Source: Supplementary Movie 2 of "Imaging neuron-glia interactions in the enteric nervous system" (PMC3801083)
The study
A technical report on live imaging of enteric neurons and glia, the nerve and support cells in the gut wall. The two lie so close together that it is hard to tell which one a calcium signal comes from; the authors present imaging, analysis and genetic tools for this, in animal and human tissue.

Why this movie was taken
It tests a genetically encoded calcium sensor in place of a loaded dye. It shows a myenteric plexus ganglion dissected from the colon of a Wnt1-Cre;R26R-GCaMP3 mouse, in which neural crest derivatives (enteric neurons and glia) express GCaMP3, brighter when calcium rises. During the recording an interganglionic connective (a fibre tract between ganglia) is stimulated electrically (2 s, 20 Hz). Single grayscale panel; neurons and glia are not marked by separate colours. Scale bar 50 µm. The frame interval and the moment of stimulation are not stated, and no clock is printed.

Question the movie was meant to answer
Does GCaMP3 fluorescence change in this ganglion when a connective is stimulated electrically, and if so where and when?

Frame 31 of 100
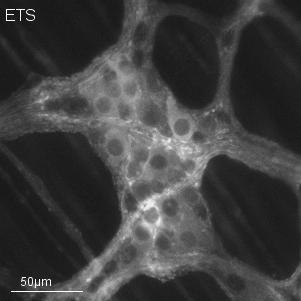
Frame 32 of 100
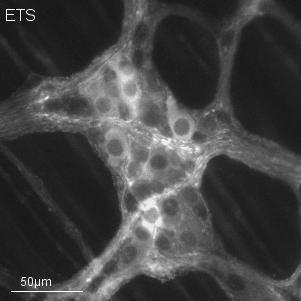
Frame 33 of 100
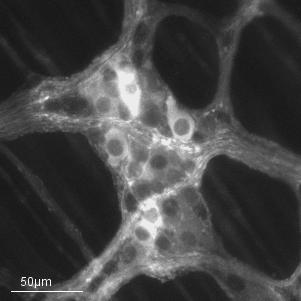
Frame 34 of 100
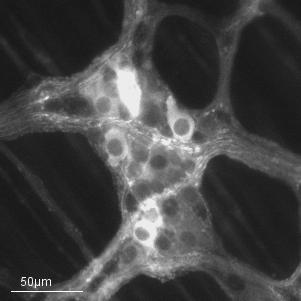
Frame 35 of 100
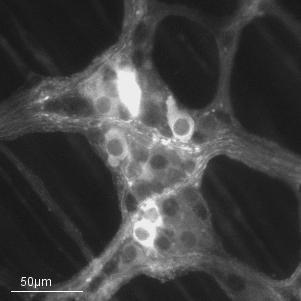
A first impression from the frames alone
One cell clears its evoked calcium far more slowly than any other. Seen: it rises with the train, peaks around frames 34–35, still holds roughly 40% of its rise at frame 49 and reaches rest only around frames 75–80, while axons are half recovered by frames 36–37 and most cells are at rest by about frame 55. Glare is unlikely, because it outlasts and outshines its bright neighbour. Inference: slow synaptic excitation, receptor-driven store release, weak calcium extrusion, or a sensor-related effect could prolong it. Known: 20 Hz trains evoke slow synaptic potentials in other myenteric work (PMC6504831).

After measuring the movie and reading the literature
One gut nerve cell stays bright unusually long
After one two-second electrical stimulus to a nerve tract in mouse gut, one neuron-like cell kept its calcium signal raised far longer than its neighbours, and the last part of the glow came mostly from a spot over an adjoining support cell that brightened again later.

This is one cell in one stimulation, with no blocker, repeat or neuron stain, so why it is slow cannot be decided here. That it is slow can.

A two-second electrical train lights up the axons of this mouse colon ganglion and several neurons. One round cell beside the brightest responder keeps about half of its raw rise at frame 49 and reaches 10% only at frame 67, while eight other clear cell bodies get there by frames 42-52. It is not clipped, the tissue hardly moves, and at frame 49 it is brighter than the neighbour accused of glare.

Two parts of the first description are wrong. The cell is not alone: a weaker site lower in the ganglion is also slow. And the end of the tail is mostly another source. From frame 57 the bright spot shifts about 8 pixels; a small local re-rise, eight counts against 0.44 of control variation, peaks at frames 62-63 and is gone by 78. Aligned by landmarks to within about 2 pixels, the paper's Sox10 stain has a glial nucleus there and none on the slow cell. Of seven glial nuclei mapped this way, only this one shows the re-rise. I infer a neuron with a glial cell answering later; position is the only evidence for the latter.

A tempting further step is that the cell starts late. Its contrast with its surroundings peaks at frame 41 or later in 12 of 12 directions, against about 34-38 for seven fast cells. But in seven directions the surroundings were brighter at first, which alone would give a late peak; one direction shows clear early signal; a fast neighbour touching it looks late in 6 of 9 directions; and 61 choices of background put the peak anywhere from frame 35 to 47. The raw signal never rises again. A late start is possible, not shown.

In the ATP movie of the same ganglion, this cell recovers slowest of 15 sites and the second slow site third. That fits poor calcium clearance as well as purinergic or other slow input, and glia over the cell could contribute.

The paper does not plot or mention the cell; its ETS map barely shows it, and panels A, B, D and E add no time course. Prolonged calcium after 20 Hz trains is known in mouse colon neurons (PMC9232139). What is left is a single example of a slow neuron-like cell whose tail merges with a neighbour's later signal. Repeated trains under P2Y1 and mGlu blockers, confocal, with HuC/D and Sox10 stains, would settle it.

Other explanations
1. Prompt rise with slow clearance (weak extrusion, buffering, sensor load): 0.35. For: raw trace rises with the train and never re-rises in this cell; ATP recovery is slowest too; the late contrast peak can follow from slow decay under fast haze. Against: two directions show almost no contrast in the first frames (left edge -4.5 to -0.9 in frames 31-34) and the decline is not exponential.
2. Glial sheath over the neuron supplies the slow signal: 0.25. For: the authors' rule (delayed, near-Gaussian means glia), strong ATP response at this place, widefield optics. Against: the signal outlines a large round Sox10-negative cell, and the mapped glial nucleus beside it has another time course.
3. Glare from the bright neighbour: below 0.05 for the tail; it explains part of the early peak.
4. Motion, focus or compression: below 0.05 for the main tail; 0.1 for the late re-rise, which falls abruptly (9.7 to 1.4 counts from frame 76 to 78) though it is local.
5. Poor cell health: 0.1; baseline is stable and recovery complete.

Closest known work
PMC9232139 (opened in passages) is nearest: 20-pulse 20 Hz trains in mouse colon myenteric ganglia; slow depolarisations and the calcium transients they evoke return to baseline within 1-5 minutes. Same: prolonged neuronal calcium after a train. Left as new: only the co-location of one slow cell with a later re-rise over an adjoining Sox10 nucleus, and the slow ATP recovery of the same cell. PMC3801083 (source, opened): same recording, cell not described; it already warns of mixed neuron/glia signals. PMC6504831 (opened in passages): same mouse line, colon, 20 Hz train, amplitude reduced by an mGluR blocker; no decay found in the passages read. PMC9856182 (opened in passages): mGlu blockers, amplitudes. PMC5816811 (opened in passages): ileum, GABA receptors, amplitudes. PMC4639702 (opened in passages): long transients in Wnt1-GCaMP3 colon, neuron or glia unresolved, spontaneous activity. PMC3561405 (abstract only): P2Y1 slow EPSPs in guinea-pig ileum.

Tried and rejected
A firm claim that the cell starts late: withdrawn after the 12-direction and 61-reference tests. Regressing out the strong neighbour (peak at 46) rejected because that neighbour is clipped and the fit forces early signal to zero. Two misplaced lower regions re-measured. The second site's early contrast cannot be read: outside is brighter in 6 of 8 usable directions. Sites 183,153 and 210,126 not used for the electrical response because a pre-stimulus event (first) or baseline change (second) spoils the trace. Movies 1 and 4 not comparable.

